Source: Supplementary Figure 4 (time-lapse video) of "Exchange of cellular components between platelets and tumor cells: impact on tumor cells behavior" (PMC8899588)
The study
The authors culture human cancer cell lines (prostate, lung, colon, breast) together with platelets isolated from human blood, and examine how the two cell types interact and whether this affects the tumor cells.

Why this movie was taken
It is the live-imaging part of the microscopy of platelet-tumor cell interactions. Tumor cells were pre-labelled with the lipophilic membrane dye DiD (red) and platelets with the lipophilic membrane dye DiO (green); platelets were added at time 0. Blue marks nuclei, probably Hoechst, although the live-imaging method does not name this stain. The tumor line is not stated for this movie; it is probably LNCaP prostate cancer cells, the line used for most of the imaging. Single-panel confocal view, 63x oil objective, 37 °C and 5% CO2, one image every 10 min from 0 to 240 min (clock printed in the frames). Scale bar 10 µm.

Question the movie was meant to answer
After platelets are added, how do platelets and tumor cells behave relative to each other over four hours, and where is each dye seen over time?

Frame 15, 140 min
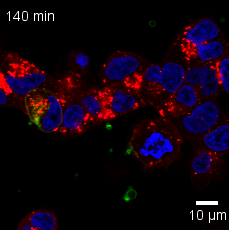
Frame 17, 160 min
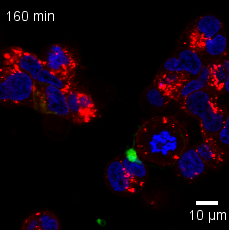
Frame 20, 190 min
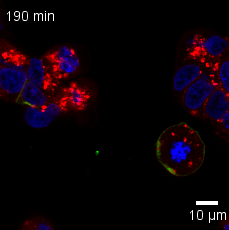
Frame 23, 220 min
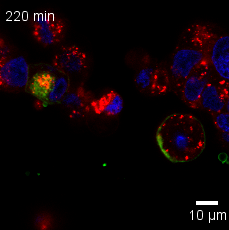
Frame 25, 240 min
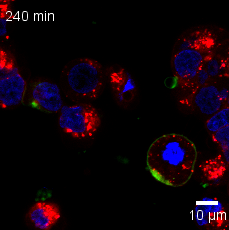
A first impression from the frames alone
A compact platelet aggregate seems to collapse into a flat membrane crescent after about two hours of stable contact. Seen: the aggregate is a compact lump on the mitotic cell from 50 to 170 min, with little DiO elsewhere on that cell until 140 min. The lump is out of view at 180 min while the whole rim brightens. From 190 min the same side carries two thick patches, then one crescent still present at 240 min. Known: a lipid dye in a continuous bilayer can spread around a cell within minutes. Inference: the slow step is probably opening a lipid connection, not diffusion. The lasting crescent suggests a flattened platelet layer only partly continuous with the tumor membrane. A late switch from adhesion to spreading or hemifusion would differ from simple uptake.

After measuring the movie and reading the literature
Platelet dye crescent replaces lump on dividing cell
On one dividing cancer cell in one movie, a clump of platelets is still attached when its membrane dye appears around the whole cell edge; the clump is then lost from view and a thick arc of the dye is seen at the edge, but a single optical slice cannot show that the clump became the arc.

This is one cell in one movie, and the decisive test, following a single aggregate in depth, was not recorded. What could be checked went partly against the first reading. Between 50 and 170 min a dense platelet lump is in view in 8 of 13 frames; it vanishes at 80 and returns, gives way to fragments and a ring-shaped platelet at 120, is not attached at 130, and a dense lump is present again at 150. The slice may have moved, or a second aggregate may have arrived. A two-hour delay in one contact is therefore not shown, and loss of the lump at 180 min is not proof of collapse.

The dye transfer itself is clear. The far edge of the cell shows no green through 130 min, a trace at 140-150, and a steady rise at 160 and 170 while a compact lump is still attached. The edge is brighter beside the lump than opposite, then about even at 180. This points to local delivery from the contact, though the mechanism is untested.

From 190 min the same side carries thickened arcs, strong at 190, 220 and 240 and weak or patchy at 200-210, when the cell's section also shrinks. At 240 min the arc reaches 17 times the far edge. The lump stood outside the cell outline, whereas the arc does not protrude in 6 of 6 frames. That fits platelet membrane indented into, merged with or partly taken up at the cortex; an oblique cut through a fold remains a serious rival. I first thought the arc was rich in the tumour's own red dye, which would suggest mixed membranes. Compared with other stretches of the same cell edge, this holds in only 3 of 6 frames, so mixing is unproven.

A second cell gains a green edge and patch, so rim labelling is seen in two cells and the sequence in one.

The authors arrow this same cell in Fig. 2C up to loss of the lump and call it fusion. Their electron micrographs show contact, fusion and internalization. Yet their transwell test still gave 83.8% dye-positive LNCaP cells at 24 h without contact, so dye alone cannot establish fusion.

What is left beyond the paper is a dye gradient around an attached lump and a later arc at the edge, in one cell. A z-stack with CD41, and bleaching of arc and rim, would decide what the arc is.

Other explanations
1. Section geometry (about 25%, and may contribute to any other): an already dyed flank or fold is cut obliquely. For: section radius and chromatin change at 200-220 min; arc strength jumps between frames. Against: at 240 min the section is large (R 11.5 µm), the rest of the rim is 0.7 µm thick, yet local line density is 17 times the far rim.
2. Partial engulfment of platelets at the cortex (about 15%). For: arc not protruding in 6 of 6 frames; the paper's electron micrographs show platelets inside cells; the left cell has internal DiO. Against: arc stays peripheral and smooth, without rings.
3. Aggregate detached or out of plane, with separate platelets making the arc (about 15%). For: lump lost and regained twice; a free aggregate is elsewhere in the field at 180 min. Against: same side of the cell.
4. Platelet or microvesicle coat without lipid mixing: not excluded without CD41/CD61; the thin even rim makes it less likely. Vesicle or contact-free dye delivery could add to the rim (transwell), but does not predict the gradient at 160-170 min.
5. Bleed-through or saturation: cannot explain the green rim or arc. Red in the arc is not mainly bleed-through but may be the cell's own vesicles.

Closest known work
Nearest opened: PMC8899588, the source paper: same cell and movie, lump, green rim and loss of lump shown and called fusion. Left as new: only the dye gradient at 160-170 min and the later non-protruding arc, in 1 cell.
PMC11990068 (opened, passages): platelet-like particles with lung tumour cells, fusion or internalization suggested from z-stacks at 24 h; protein/RNA cargo, no lipid time lapse.
PMC9966157 (opened, passages): intact platelets bind myeloma cells without endocytosis; 200 nm fragments are taken up. No lipid spreading.
PMC5459805 (opened, passages): platelet ballooning and vesicle shedding in aggregates; possible identity of ring-shaped platelets. No tumour cells.
PMC4175751 (abstract only): DiO passes between co-cultured cells with very little fusion.
Martins Castanheira 2022, 'Uptake of Platelets by Cancer Cells and Recycling of the Platelet Protein CD42a' (title only, in a reference list; not opened): lead for rival 2.

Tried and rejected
Lump tracking failed at 80 and 120-140 min. Rim scripts in checks crashed and gave no results used (a check gave only the scale bar, 22 px). My first reading that the arc holds tumour dye well above the rest of the cell was tested against other cortical windows and held in only 3 of 6 frames, so it is withdrawn as a general statement. The red/green ratio test for oblique sectioning was inconclusive: far-rim red is barely above cytosol. Dye mass balance was not attempted, as one slice with clipped background cannot give it. The ten permitted searches gave no other live record of a platelet lump-to-crescent change; they cover only titles and abstracts of open papers.

